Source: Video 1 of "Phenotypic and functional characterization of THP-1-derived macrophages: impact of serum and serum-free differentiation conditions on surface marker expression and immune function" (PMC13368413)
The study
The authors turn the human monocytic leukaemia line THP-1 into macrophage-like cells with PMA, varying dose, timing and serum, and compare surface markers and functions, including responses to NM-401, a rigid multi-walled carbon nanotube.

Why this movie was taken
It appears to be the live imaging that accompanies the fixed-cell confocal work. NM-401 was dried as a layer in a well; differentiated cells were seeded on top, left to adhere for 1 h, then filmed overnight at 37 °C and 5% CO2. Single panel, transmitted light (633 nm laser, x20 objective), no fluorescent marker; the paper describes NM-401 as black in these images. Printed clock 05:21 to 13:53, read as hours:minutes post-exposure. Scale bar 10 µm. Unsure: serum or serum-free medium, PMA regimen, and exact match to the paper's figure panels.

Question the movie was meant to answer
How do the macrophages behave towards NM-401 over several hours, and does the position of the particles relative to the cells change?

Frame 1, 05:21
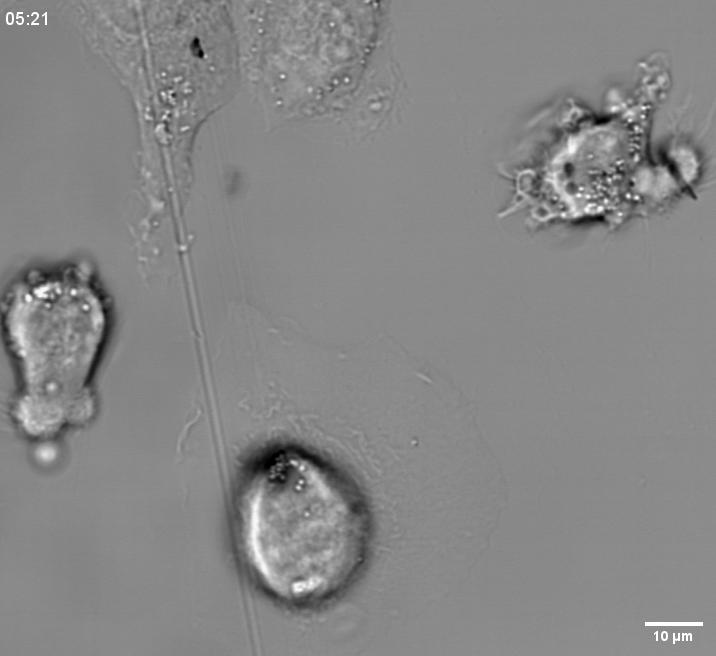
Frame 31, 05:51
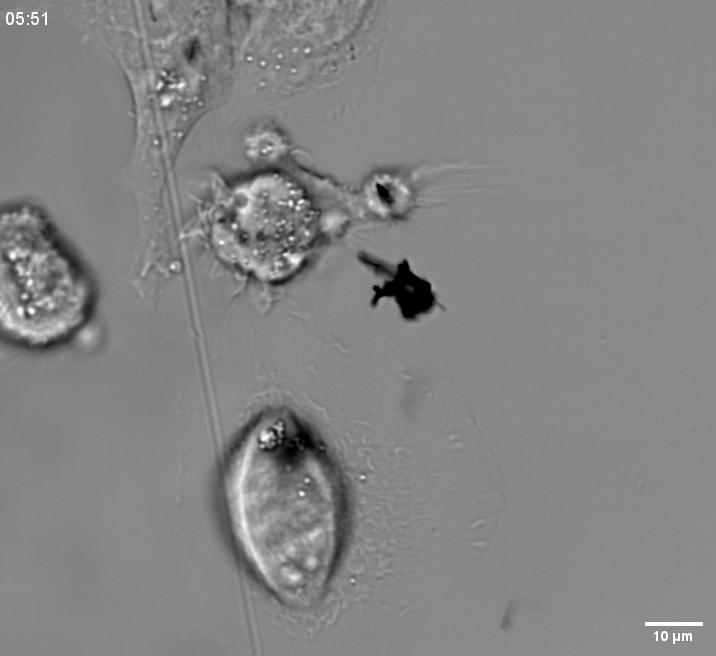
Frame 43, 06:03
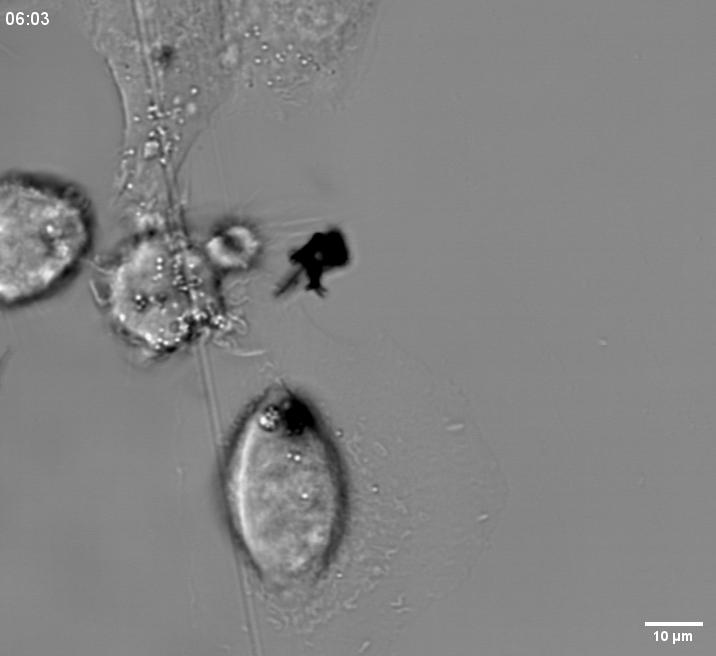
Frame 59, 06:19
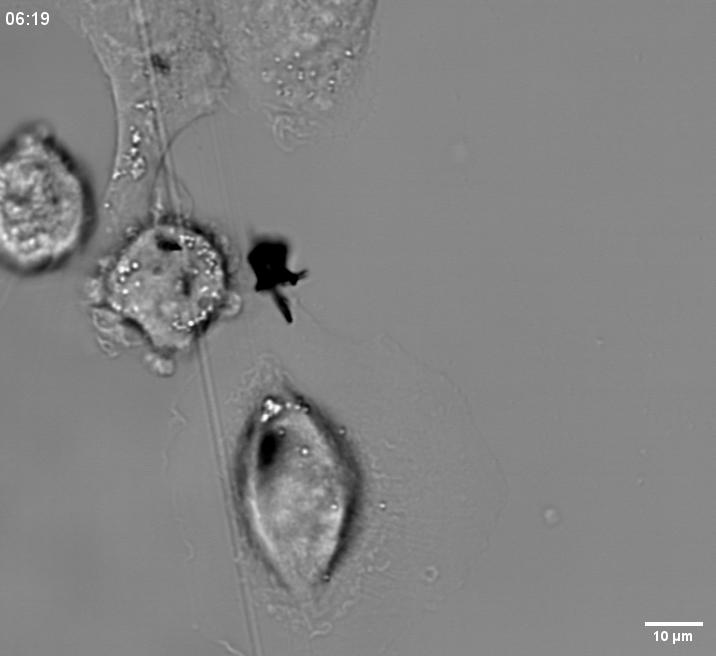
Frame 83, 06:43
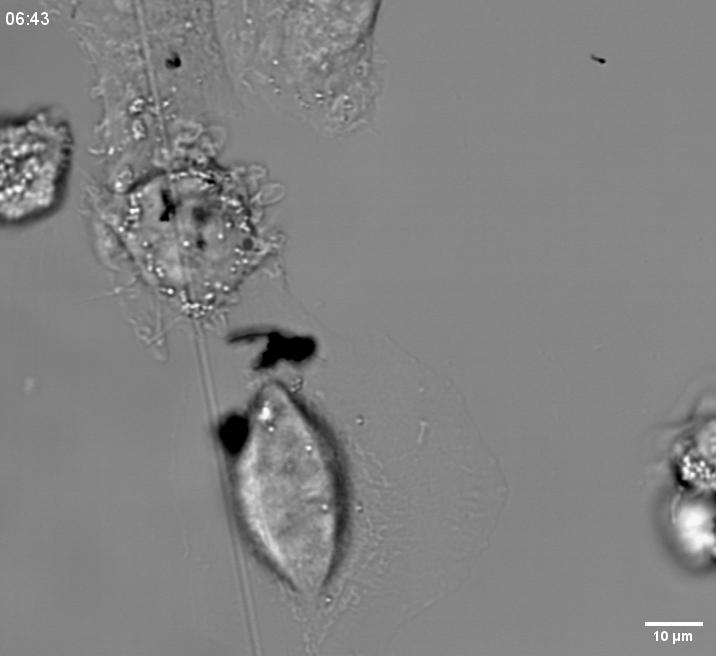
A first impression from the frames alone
Dark body and granule cluster swap sides of the tip in antiphase. In sampled frames the dark body and the bright granule cluster lie on opposite sides of the tip, and they exchange sides together: body right of the granules at 05:35, 05:51 and 06:03, left at 06:34 and 06:48, right at 07:01, left again at 07:17. The notes describe the body swinging but not this coupling. Inference: the whole apical cap, with cortex and organelles, may rotate back and forth about the long axis of the cell and carry an outside load and inside granules together. That would replace separate pulls on a loose particle. A simpler reading is that the bulky body displaces or hides the granules.

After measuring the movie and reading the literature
Roaming nanotube clump passes nearly still granules
In one macrophage a black clump of carbon nanotubes roams across the cell tip past a cluster of bright granules that hardly moves, so the two appear to swap sides mainly because the clump crosses over.

The test that would decide the rotation idea directly, three-dimensional angles of body and granules, cannot be run on a single-plane movie. The tests that can be run came out against it.

A domed macrophage carries a black NM-401 body near its upper tip, beside a compact cluster of bright granules. The first reader saw them exchanging sides together and suggested that the whole cap rotates.

The relative side changes are real. With no stage drift and no repeated frames, the body passes from right to left of the cluster at frame 59, back at 93-96, and left again at 109: three exchanges in one cell. Body positions in frames 99-118 were placed by eye, because a second agglomerate overlaps it.

What swaps is mainly the body. I let an algorithm choose its swings. In 6 swings of 24-79 px the cluster moved 0.7-22 px, opposite in raw sign in 4 of 6; in the other 2 it moved under 3 px. Only one of the four opposite swings (39-83, cluster +4 px) is free of a bad seed or hand-placed points. The raw correlation is 0.01; after detrending it is -0.59 with slope -0.27, but on automatically tracked frames the interval reaches zero. A control in which a synthetic dark blob crosses an unmoving cluster produced up to 4 px of apparent shift, mainly away from the blob, so part of the antiphase is made by the measurement. The 18 and 10 px shifts in the last two swings exceed that.

A cap carrying both at 180 degrees should give a slope near -1 (inference). Separation varies from 9 to 93 px, the body loops down the dome alone in frames 1-20, and after frame 118 it leaves while the cluster stays. These meet the reader's refuting conditions. One dome spot moves opposite to the body late on (r -0.90), but an earlier one has the other sign and other spots are mixed. A small roll remains possible, not shown.

Seen: a body moving past a nearly parked cluster. Untested: what moves it, its depth, and whether it pushes the granules. Video2 offers no usable repeat.

The source paper shows this cell only as a still in Figure 8A and does not discuss this motion in the passages searched. Macrophages that shift rigid fibres without engulfing them are described in PMC12998087. What remains is ordinary movement of a particle past organelles in one cell.

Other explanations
1. Rigid rotation of the whole apical cap: about 3%. Needs a slope near -1 for an equal-radius pair at 180 degrees (inference), constant angular offset, and other cap granules rotating too. Found: slope -0.27, tenfold change in separation, 2 of 6 swings with no opposite cluster movement, small mixed-sign spot movements. True 3D angles cannot be measured from one plane.
2. Small partial roll or recoil of the cell body: about 10%. For: a dome-interior spot with r = -0.90, slope -0.16 in frames 92-121 and +12 px in swing 102-118. Against: in the same swing 7 other tracked spots moved -6 to +6 px with mixed sign, although most lie low in the cell, and an earlier dome spot (61-91) has r = +0.54.
3. Granules wholly still and the antiphase shift wholly measurement bias: included in the best explanation. For: up to 4 px bias. Against: shifts of 10-18 px in the last two swings exceed it.
4. Stage drift or splicing: under 1%.

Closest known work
PMC12998087 (opened in passages, nearest): 1 frame/min time-lapse in which NR8383 macrophages constantly grab and move rigid silver nanowires without fully internalising them. Same: a macrophage shifts a rigid load about for a long time. Differs: other cell and material; no granule cluster. What is left as new is only a description of a nanotube body passing a parked granule cluster in one cell.
PMC5299216 (opened in passages): surface beads move at the speed of actin retrograde flow in fibroblast lamellipodia; directional, no organelles.
PMC13368413 (source, opened): same cell as a still, no motion analysis.
PMC8982894 (abstract only in search): periodic cortical waves in mouse embryos; no load.
No paper on a load and granules exchanging sides was found in the searches made.

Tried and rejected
Phase-correlation drift and a first scratch-line correlator jumped because cells or the double line dominated; a narrow strip template showed zero shift. The automatic body tracker jumped to the second agglomerate at frame 99 and was replaced by hand points read from a check. Hand-picked swings made the coupling look more regular than automatically chosen ones and were dropped. Circular-shift p values come from about 106 non-independent shifts and are not relied upon. Azimuth angles were not computed, since single-plane images give no depth. The Video2 correlation was discounted.

